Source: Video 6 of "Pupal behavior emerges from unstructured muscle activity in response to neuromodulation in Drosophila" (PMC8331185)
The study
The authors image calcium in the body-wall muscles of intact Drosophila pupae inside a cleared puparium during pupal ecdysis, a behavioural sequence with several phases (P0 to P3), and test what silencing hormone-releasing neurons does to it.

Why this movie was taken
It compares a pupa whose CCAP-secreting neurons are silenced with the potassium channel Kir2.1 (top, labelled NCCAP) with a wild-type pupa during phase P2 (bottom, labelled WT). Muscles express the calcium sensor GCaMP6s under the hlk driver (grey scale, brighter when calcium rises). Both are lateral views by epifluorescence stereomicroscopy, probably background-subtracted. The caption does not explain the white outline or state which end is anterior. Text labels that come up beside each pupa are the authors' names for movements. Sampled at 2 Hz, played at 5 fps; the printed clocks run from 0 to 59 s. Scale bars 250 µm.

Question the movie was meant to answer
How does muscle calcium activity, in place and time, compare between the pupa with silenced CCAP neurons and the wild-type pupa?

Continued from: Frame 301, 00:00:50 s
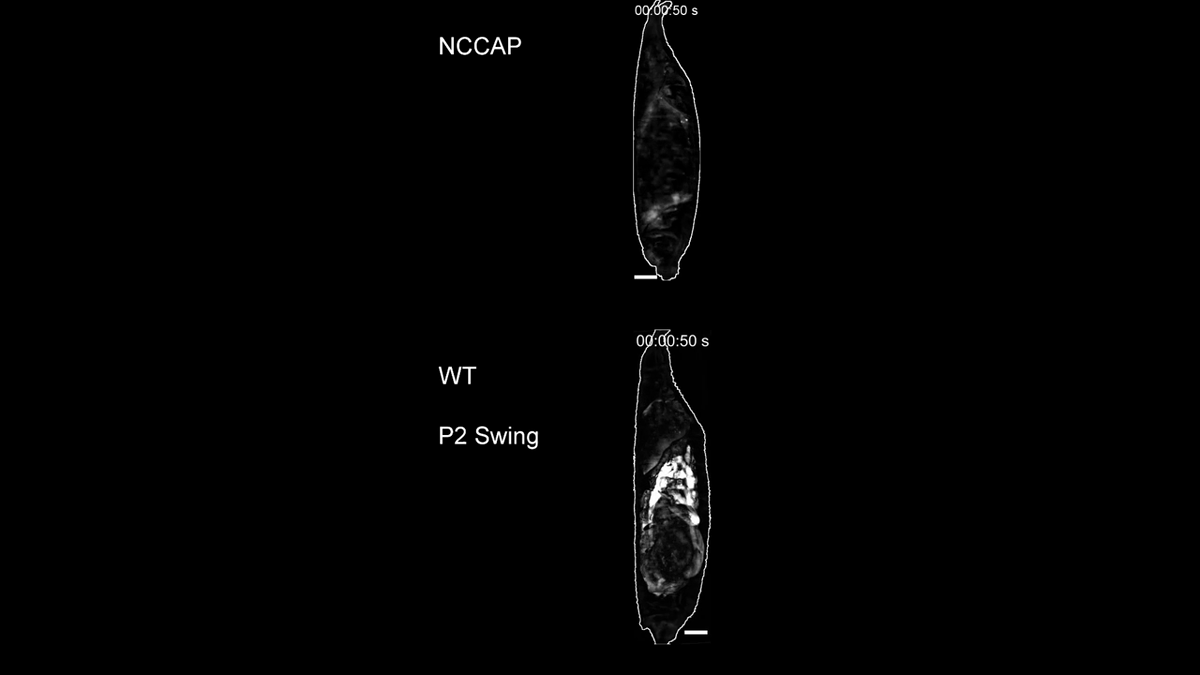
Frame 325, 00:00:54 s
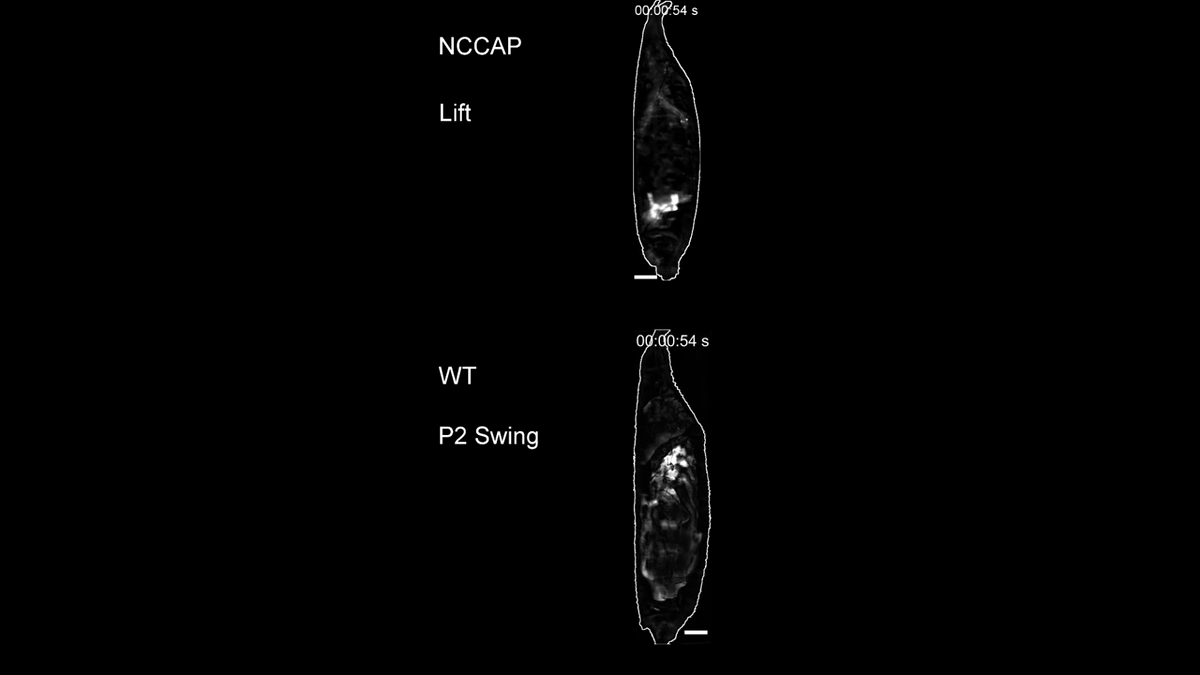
The wild-type pupa is ending its third swing, releasing the pointed-end block while driving a late contraction in the relaxed segments. Crosswise fibres in the block lose calcium level by level, until mainly the group nearest the pointed end stays active. As the block shrinks, lengthwise fibres on the bowed margin beside the chamber gain calcium from about 51 s, peak at 52–53 s, then fade by 54 s as the bow straightens and the chamber narrows. This stronger pulse, not the brief one at 47 s, best matches the earlier late margin activity. It comes about 15 s into the swing, against 9–10 s before, so it probably follows block release more than elapsed time, fitting a return stroke or a contraction of the far side. A thin crosswise bar also brightens in a relaxed segment, as in the second swing, without starting a wave.

The silenced pupa rests until about 53 s, then sharply recruits its blunt-end row in a fourth Lift. The pointed-end group has not joined. Like the second Lift, this one follows another Lift, not a rolling contraction on the visible side.

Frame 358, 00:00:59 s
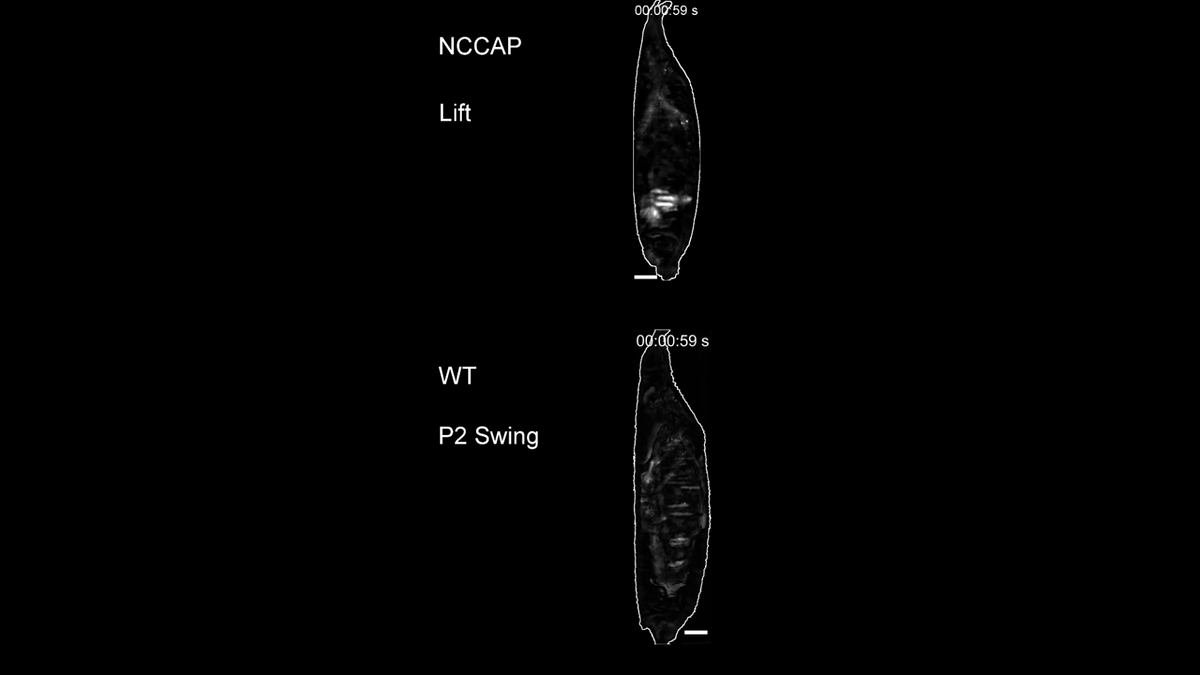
The wild-type pupa closes its third swing as the pointed-end group loses calcium and the segments spread apart, exposing separate crosswise bars. At about 55 s, short crosswise fibres in two levels near the blunt end brighten sharply, hold for about 3 s, then fade, with weaker bars at levels farther on. The earlier pulses involved one set, so this closing step can engage several segments. It comes 2–3 s after the late margin contraction in all three swings, so it probably follows that contraction, not a fixed 12–13 s delay as I suggested. The front of the body eases forward, but stops short of where it began.

The silenced pupa holds its fourth Lift in the blunt-end row, which bunches into thick stubs. A lengthwise strip at one margin extends toward the pointed end at about 56–57 s, as it does in the authors' wild-type P1 Lift, then fades. From about 58.5 s the row gives way to parallel side-spanning bars, like those that opened the second rolling contraction at about 34 s, so another may be starting; no wave has travelled by the end. The pointed-end group never joins. Across this movie, the silenced pupa's circuits produced Lifts and rolling waves but no full swing, so CCAP-neuron output is probably needed to move on from the earlier program and assemble the swing.

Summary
Motor neurons excite repeated muscle sets in each abdominal segment, and GCaMP6s reports the calcium that drives contraction. The wild-type pupa repeats one compound program, with swings starting near 0, 17 and 36 s. Side-spanning fibres, probably lateral transverse muscles, activate weakly at many levels. Lengthwise fibres then join near the blunt end, and a shortened block travels to the pointed end, probably the head end, in about 8–14 s while segments behind it relax. The second and third swings each pull the front of the body back from the pointed end of the case by about 0.2 mm, with only partial rebound. A late margin contraction and a brief crosswise pulse follow each swing. At 59 s, faint bars across several levels may be residual activity or the next swing's opening.

The silenced pupa's muscles still contract vigorously, but in separate movements: a Swing Attempt that stalls (0–11 s), rolling contractions (about 12–19 and 33–43 s), and four Lifts (about 22–26, 29–33, 44–50 and 53–59 s), the last perhaps turning into a rolling contraction. Its rolling waves reach the pointed end, yet its front end never retracts. Lifts and rolling contractions are normal before P2; in other work, silencing a subset of CCAP neurons blocked P2 and prolonged that earlier phase (PMC5720592). CCAP-neuron signals therefore probably help the circuit leave this program and assemble the multi-muscle swing; they are not needed for excitation, propagation or release as such.

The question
The wild-type pupa coordinates crosswise and lengthwise muscles across many segments, as a travelling block repeated every 17–19 s (10, 23 and 40 s). The silenced pupa activates muscles locally (10 and 59 s), at both ends with a quiet middle (23 s), or as a wave of mainly side-spanning fibres (40 s). These resemble the Lift and rolling contraction of the authors' wild-type P1 pupae, with an occasional swing attempt. It never completes a swing here.

The movie shows this contrast clearly for these two animals, but answers the broader question only partly. It has one pupa per condition, about a minute each, seen from one side. It cannot show left–right alternation, and a Lift with no visible rolling wave may have been followed by one on the far side. Exact muscle identity, and whether silencing acts at once or through earlier development, also stay open. Brightness may not be comparable between animals, and head eversion itself is not seen.

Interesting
1. The wild-type pupa activates side-spanning fibres weakly before the lengthwise wave, and the first fibre's level varies. Two separate drives may prepare and then direct the swing. In the authors' dissected preparation, added CCAP raises calcium in lateral transverse muscles within a minute or two, so the peptide might contribute to the first. The silenced pupa still drives similar fibres strongly, so CCAP-neuron output is not needed to excite them. I am moderately sure of two drives, not of CCAP's part. Blocking the CCAP receptor in these muscles would test it.

2. Each wild-type swing ends with a margin contraction (peaking near 9, 27–28 and 52–53 s), then a crosswise pulse 2–3 s later. This may be a return stroke that resets the segments, or the opposite side's swing seen at the body's edge. The order is fairly certain; the function is a guess, and bending may expose margin fibres. Imaging both sides at once would separate these.

3. The silenced pupa's pointed-end group is active in the first and third Lifts, which follow rolling contractions, but not in the second and fourth, which follow Lifts. It is probably the tail of the rolling wave overlapping the next Lift; the authors' wild-type P1 bout shows the same group at the end of RollCon and the start of Lift. Four events make this weak evidence. Longer recordings of silenced and wild-type P1 pupae would test it.

